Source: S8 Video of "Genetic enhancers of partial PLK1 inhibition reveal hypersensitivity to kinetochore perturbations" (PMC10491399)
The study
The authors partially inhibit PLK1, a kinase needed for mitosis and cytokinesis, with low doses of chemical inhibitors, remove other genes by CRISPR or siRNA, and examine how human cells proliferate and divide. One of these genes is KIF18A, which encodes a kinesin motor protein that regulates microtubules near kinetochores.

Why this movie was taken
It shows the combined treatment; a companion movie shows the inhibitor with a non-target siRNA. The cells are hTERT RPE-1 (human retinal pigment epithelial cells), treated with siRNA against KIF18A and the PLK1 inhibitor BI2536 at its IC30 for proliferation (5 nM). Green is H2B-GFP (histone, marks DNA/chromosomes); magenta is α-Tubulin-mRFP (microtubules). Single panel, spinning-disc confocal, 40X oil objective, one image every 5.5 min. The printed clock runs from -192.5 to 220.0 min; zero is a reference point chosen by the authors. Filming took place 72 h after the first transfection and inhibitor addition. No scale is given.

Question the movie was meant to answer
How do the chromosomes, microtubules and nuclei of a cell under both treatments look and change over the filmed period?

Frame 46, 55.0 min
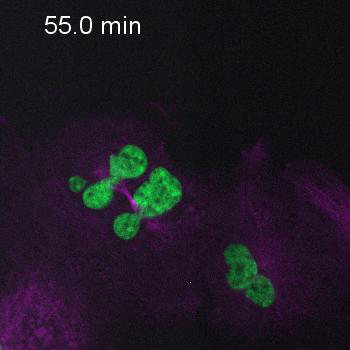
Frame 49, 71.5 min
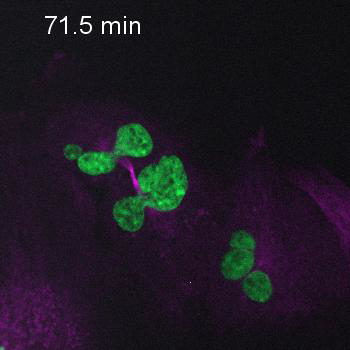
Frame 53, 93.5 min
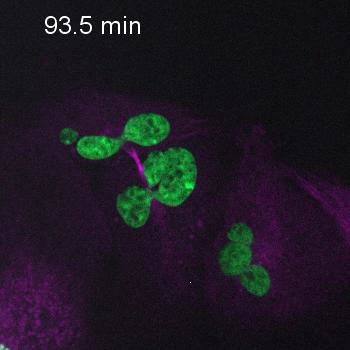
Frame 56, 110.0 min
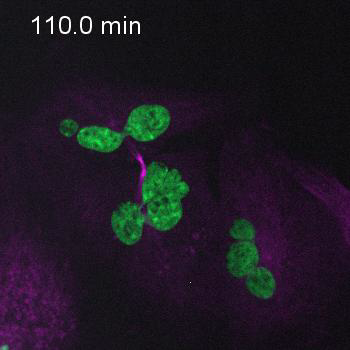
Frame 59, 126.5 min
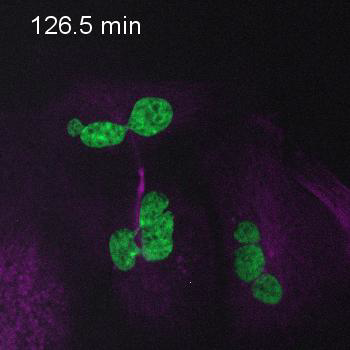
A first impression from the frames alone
Both daughters' nuclei narrow on the old spindle axis, and the gaps carry tubulin. Seen: each nucleus is constricted where its centrosomal focus and bridge end meet (frames 46-54). In the lower daughter a gap opens beside the bridge end from frame 50, and a second cleft splits the nucleus between frames 69 and 71 with bridge microtubules running through it. In the sister the neck thins to a strand; by frames 71-76 faint tubulin fills the gap and, while the thread lasts, fans toward it, so a wedge may exist there too. Inference: microtubules crossing the chromosome disc at nuclear assembly may leave a weak neck, which a long-lived bridge later widens in interphase. Established: nuclear assembly requires clearing and sealing around spindle microtubules. Against: nuclei in the companion movies are also lobed, and microtubules could simply enter gaps opened by other forces.

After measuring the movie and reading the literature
Two-lobed new nuclei with tubulin in gaps
In this one filmed cell both new nuclei formed as two lobes joined by a neck between the old spindle pole and the bridge linking the daughters, and tubulin later filled the gaps, but across six dividing cells the neck was no closer to the bridge line than the middle of the nucleus, so microtubules as the cause remain a guess consistent with published work.

The claim most in need of a test, that necks sit on the spindle-bridge axis more than expected, was not supported across cells. The neck was closer to the bridge line than the nucleus's own midpoint in 6 of 12 daughters from six cells (p = 0.85). A test against random placement does pass (11 of 12), but any central waist would pass it. The automatic bridge line is imperfect and the sample small, so alignment is unproven rather than disproved. Tests of cause (3D lamin and tubulin, bridge cutting, microtubule removal) cannot be run on these films.

What is seen is real in the main cell. Both daughters (2 of 2) re-form as two lobes. The waist is visible from frame 40 and deep by 43-44, earlier than the reader noted, with a bright tubulin focus, the old pole, on one side and the intercellular bridge on the other. In the lower daughter the neck lies within 0.2 px of the bridge line in four later frames; the upper is looser, 3-13 px. By eye the same arrangement appears in one daughter each of S2 (inhibitor only) and S5 (SKA1 depleted), is possible in S7, and is not clear in S1 or S3. With one cell per movie no treatment effect can be claimed.

Tubulin enters the later gaps. In the lower daughter a notch at frame 69 becomes a cleft by 72, with histone signal near background at most rows and tubulin mostly 55-83 against a flank near 21-36. The upper gap is only modestly enriched and keeps a thin histone strand. Whether frames 69-71 show a true split is open: projected area fell by a third and then rose, as refolding or rotation would give.

The preferred reading, at even odds, is that leftover spindle and aster microtubules obstruct the disc centre as the envelope closes. The main rival is that chromosome arrangement makes lobes and the bridge merely points at the middle. The idea that the bridge later pries the neck open is weaker: one S7 nucleus separates at 132-143 min after its bridge has gone from view, and the main cleft widens while the thread fades.

The source paper plots nuclear solidity and shows this cell in Fig 6A without remarking on the necks; Fig 4 and S2 Fig do not address them. The nearest paper, PMC7072206, already shows RPE-1 nuclei closing around telophase microtubules linked to the bridge. What is left as new is one filmed cell with tubulin in a cleft hours after anaphase.

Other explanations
1. Chromosome arrangement gives lobes, and a central waist is near the bridge line simply because the bridge points at the nuclear centre (about 30%). For: the midpoint test (6 of 12, p = 0.85); the paper's attribution to chromosome segregation. Against: S2 lower daughter is strongly bent and bilobed after a compact anaphase plate (1 cell). Untested: chromosome identity or compaction. 
2. Interphase microtubule or migration forces make the neck (about 15%; about 40% for the late cleft). For: separation in S7 with no bridge in view. Against: main-cell necks exist by frames 43-44, within 45 min of anaphase. 
3. The cleft at frames 69-71 is rotation or refolding of an older fold (about 45% for that event). For: earlier folds, area fall and rise. Against: stalk tubulin runs into it. 
4. Microtubules lie above or below the nucleus (about 15% for the cleft; cannot be excluded for the necks, where H2B persists). Needs 3D. 
5. Display or compression artefact (under 3%).

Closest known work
Nearest: PMC7072206 (opened): excess TPX2 in RPE-1; telophase chromatin forms doughnuts around astral microtubules that appear connected to bridge microtubules; lamin B1 closes around them; cytochalasin B abolishes and brefeldin A reduces it. Same: cell line, telophase timing, microtubules between chromatin lobes, bridge link. Differs: TPX2; doughnuts rather than two lobes. Left as new: one cell filmed with tubulin entering a cleft about 3 h after anaphase. 
PMC4350100 (opened): YB-1 loss, mislocated telophase microtubules, lobulated HeLa nuclei reduced by low nocodazole. Same principle, different geometry. 
PMC12863304 (opened): paclitaxel or Tau bundles deform interphase nuclei; multimicronuclei arose only after division. No bridge. 
PMC12607486 (opened, passages; abstract): ESCRT couples envelope reformation to microtubule disassembly. 
PMC5814256 (abstract only): PLK1 and envelope on lagging chromatin.

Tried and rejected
First neck script crashed, rewritten. The pooled random-placement test (11 of 12, p = 0.0015) was rejected as evidence of specific alignment because a central waist passes it; the midpoint comparison replaced it and was null. Both use an automatic bridge line that fails when nuclei touch or the bridge is short (e.g. main 42 and 44, other5 28-36, other7 23-24), include shallow-neck frames and are low-powered, so the null does not disprove alignment. Deep-neck frames only (ratio 0.8 or less): 10 daughters, random-placement p = 0.02, with S1 (2 daughters) and S7 upper at P 0.5-0.65, against it. Area and intensity could not tell splitting from rotation. Automatic S7 bridge intensity was unusable late. Searches for bridge-driven clefts found none, which is not proof of absence.

